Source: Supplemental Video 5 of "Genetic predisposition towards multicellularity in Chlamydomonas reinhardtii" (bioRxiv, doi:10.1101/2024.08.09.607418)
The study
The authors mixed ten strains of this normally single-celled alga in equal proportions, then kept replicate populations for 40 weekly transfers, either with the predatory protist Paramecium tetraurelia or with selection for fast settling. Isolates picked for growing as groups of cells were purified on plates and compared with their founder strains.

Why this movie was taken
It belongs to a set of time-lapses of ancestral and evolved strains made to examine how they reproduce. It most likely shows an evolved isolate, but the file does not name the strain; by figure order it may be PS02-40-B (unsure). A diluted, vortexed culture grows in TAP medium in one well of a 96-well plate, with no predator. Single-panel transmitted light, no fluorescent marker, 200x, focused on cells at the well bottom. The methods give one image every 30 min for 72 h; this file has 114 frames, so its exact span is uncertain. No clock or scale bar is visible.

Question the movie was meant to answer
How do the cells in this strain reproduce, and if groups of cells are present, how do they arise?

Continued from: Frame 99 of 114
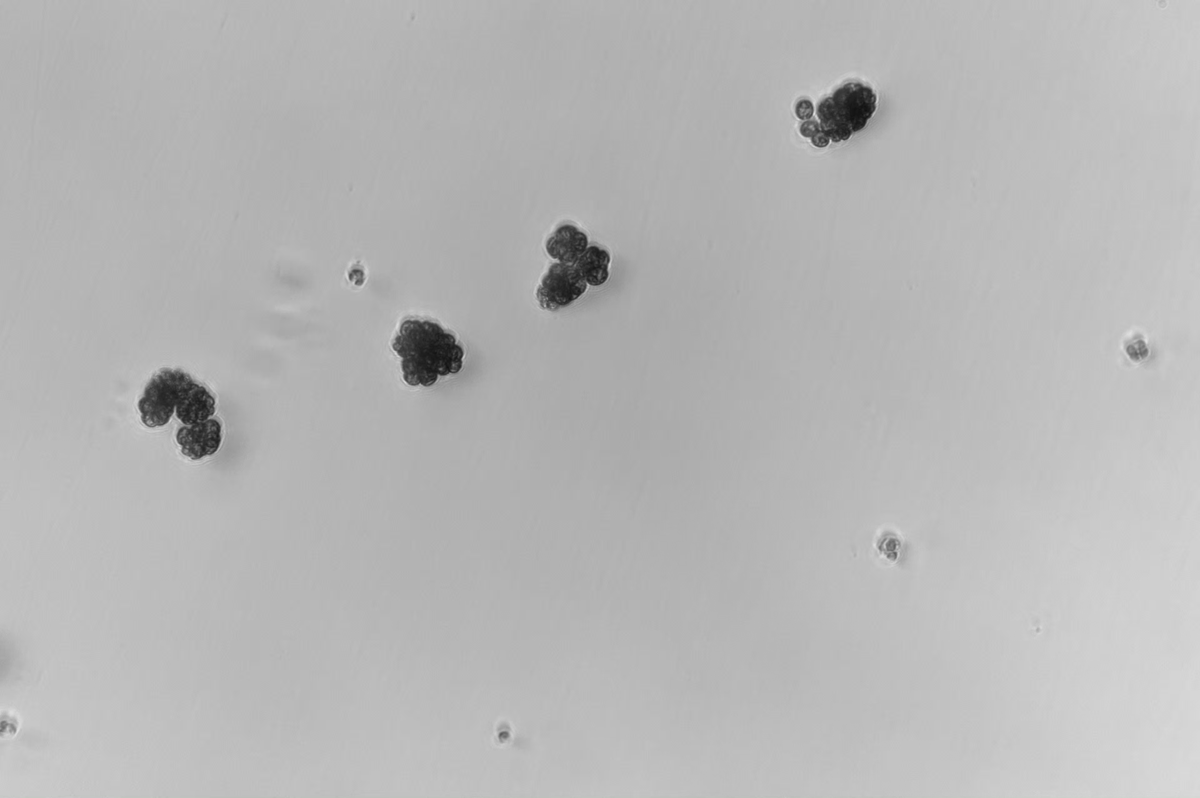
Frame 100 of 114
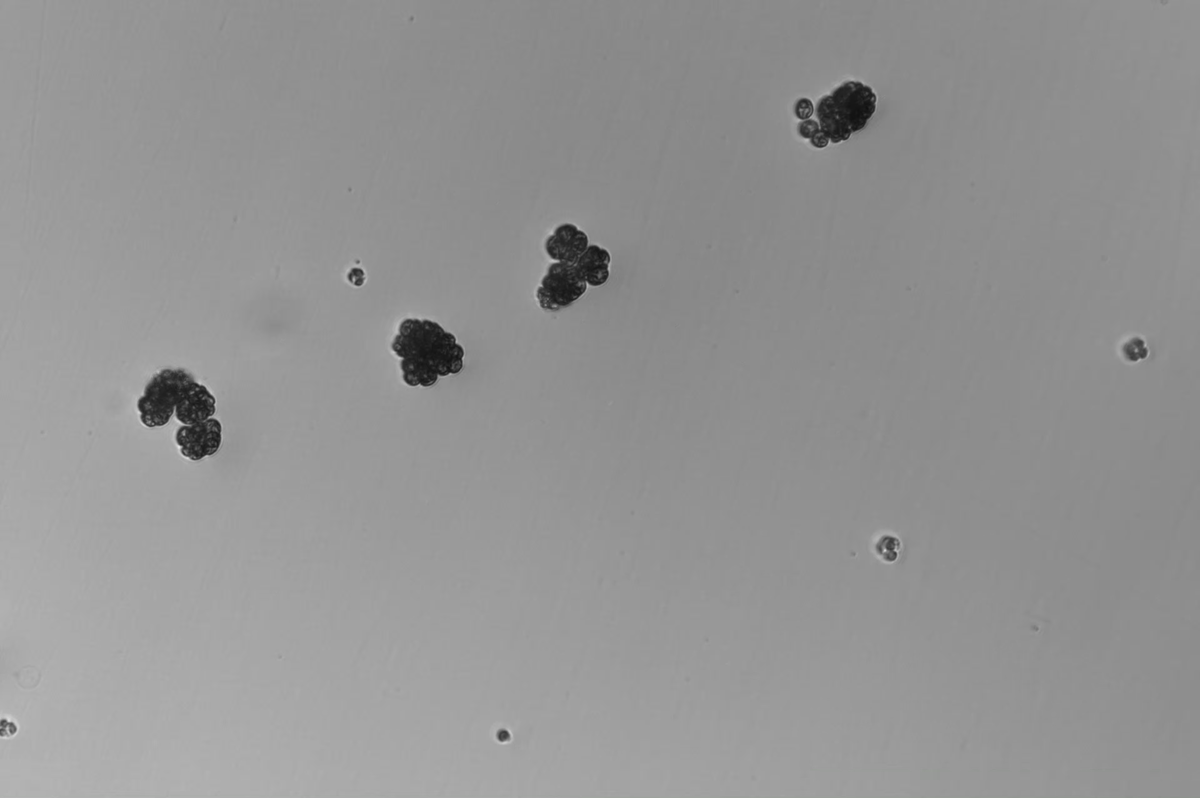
The groups did not visibly change over this 30 min step, so the end cell of the uppermost cluster's spilled row is not leaving steadily; so far it has moved in one step and then held. That cell sits where it did at what would be 49 h, still at or almost at contact with its neighbour, and the other spilled cells keep their places. Its outline is smooth and slightly oval, with no cleft. A wall or matrix remnant that gave a little and then held would explain this, though a nonmotile cell simply resting on the well bottom would look the same, and one still interval cannot exclude later release.

The leftmost cluster's lower packet keeps its narrow contact, and the lobes of the middle-upper and central clusters hold their arrangement, with no convincing new cleavage. The pale tetrad and the unequal body below it look more deeply lobed, but a focus and brightness change accounts for that, so it is not evidence that they have revived or begun to separate.

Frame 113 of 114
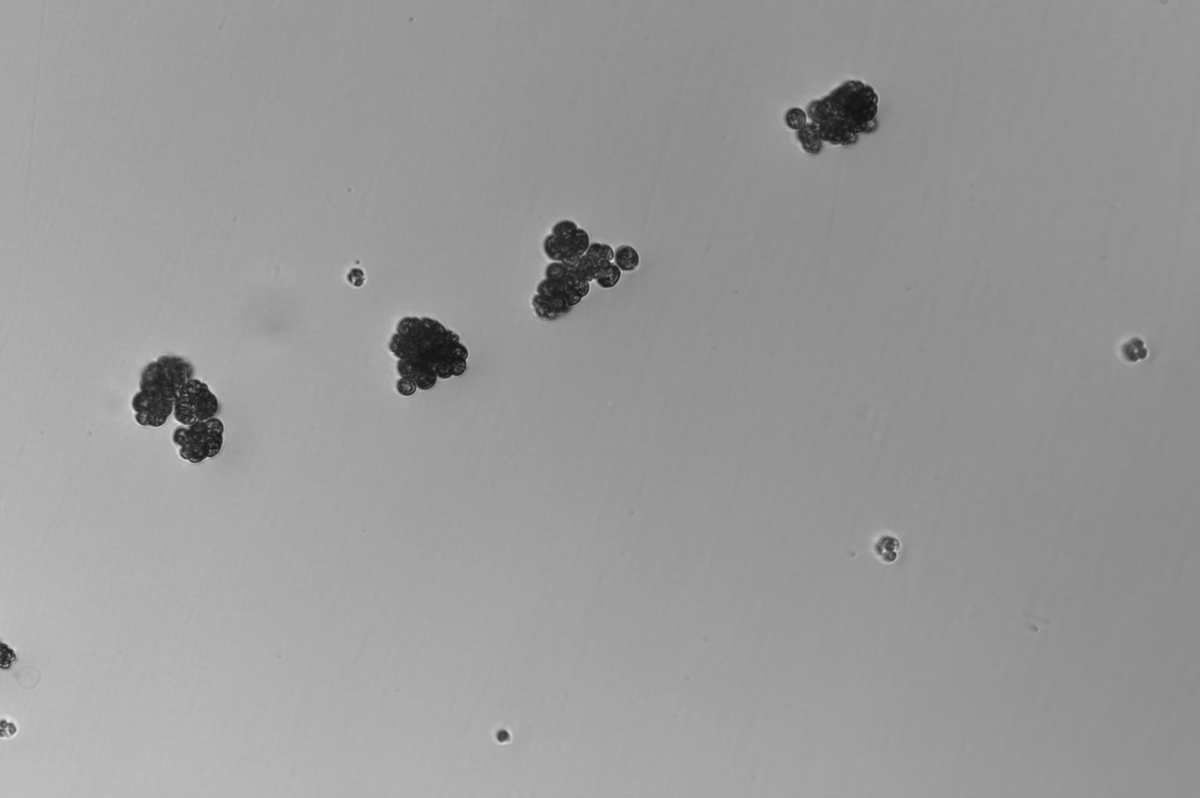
The groups are opening at more sites, some packets come apart into single cells, and cells elsewhere divide again. In the middle-upper cluster, the right-hand packet loosens from about 53.5 h and by 56 h is a short branching chain, with one large round cell at its tip that now lies at, or just beyond, contact. The central cluster pushes out a rounded cell at its lower edge between 53 and 53.5 h, and by about 55.5 h a cell at its right edge appears broken into smaller ones. Packet walls are probably rupturing locally, at times set by each packet, while remnants or matrix may tether the freed cells.

In the uppermost cluster, the end cell of the spilled row is separated by a narrow gap at 51 to 52 h, then touches the row again from 52.5 h and stays. Going out and coming back over hours fits a slack tether or passive drift better than swimming. A hole opens inside this cluster at about 52.5 h and closes by 54 h, and more pale cells bulge from its lower side by 56 h. The leftmost cluster's arc spreads slightly, but its lower packet stays attached.

A dark multicellular group appears at the field's edge by 53.5 h. It probably slid or expanded into view and touches no cluster, so aggregation gains no support. The inert bodies are unchanged.

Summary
These Chlamydomonas grow as groups that enlarge by division: cells grow, divide by multiple fission, and the daughters stay attached. Times assume 30 min per frame. Four living groups, each with three or so visible cells (probably four), enlarged without clear division until about 8.5 h. Between about 8.5 and 13.5 h, each large cell became a packet of smaller daughters, with different timing among cells and groups. The daughters did not hatch as swimmers but grew in place. A second fission began at about 34.5 h in the leftmost group and soon after in the central and middle-upper ones; it was cell by cell, and some cells stayed undivided. Packets shifted apart abruptly, first at 14.5 h in the middle-upper group and repeatedly from about 33.5 h. Rounded cells emerged from the uppermost group at 42.5 and 45 h and from the central group by 53.5 h, and one middle-upper packet became a branching chain by 56 h. Growth or division probably strained walls that ruptured locally, while unresolved wall or matrix may have tethered the cells. No multicellular propagule visibly left, and the pale bodies never grew.

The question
The movie answers this partly. It shows that cells reproduce by multiple fission within groups, and that groups enlarge because the daughters remain together: compare frames 1, 15 and 29 for growth and first division, 29 to 64 for retention, and 70 to 88 for the second division. No living cell was seen joining a group. However, aggregation was weakly tested, because the groups lay far apart and free cells were almost absent. One free round cell appears near the uppermost group only in the last frame; it may have been released or come from elsewhere. All four groups were already multicellular at frame 1, so their origin from a single cell was not filmed. In another movie of this set (Supplemental Video 7), a lone compact body becomes a group in place, which fits the same route. Frames 78 to 113 show groups loosening and cells partly released, but not a completed split into new groups.

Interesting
1. Groups open largely along packet boundaries, so older links may fail before younger walls and lineage may decide where a group breaks. I am fairly confident of the pattern, but less of the cause. Wall staining with lineage tracking, and adding lytic enzyme or blocking its activity, would test it.

2. Second fission is strikingly uneven. Some cells had divided by 38.5 h, while the round cell at the tip of the middle-upper chain at 56 h is larger than the cells of the starting groups. Some daughters may delay division, or this may be an unresolved packet. I am confident that timing varies, less so about this cell. Confocal imaging of DNA and chloroplasts would distinguish these.

3. Emerged cells stay beside their group, 13.5 h after the first emergence in the uppermost group, and one drifted clear for about an hour and came back. They may be tethered, lack working flagella, or simply rest on the well bottom. In an earlier predation experiment, some evolved strains held separated cells in place by matrix or wall, while others stayed packed within the mother wall (PMC6382799). Flagellar staining, fast video and gentle flow would separate these.

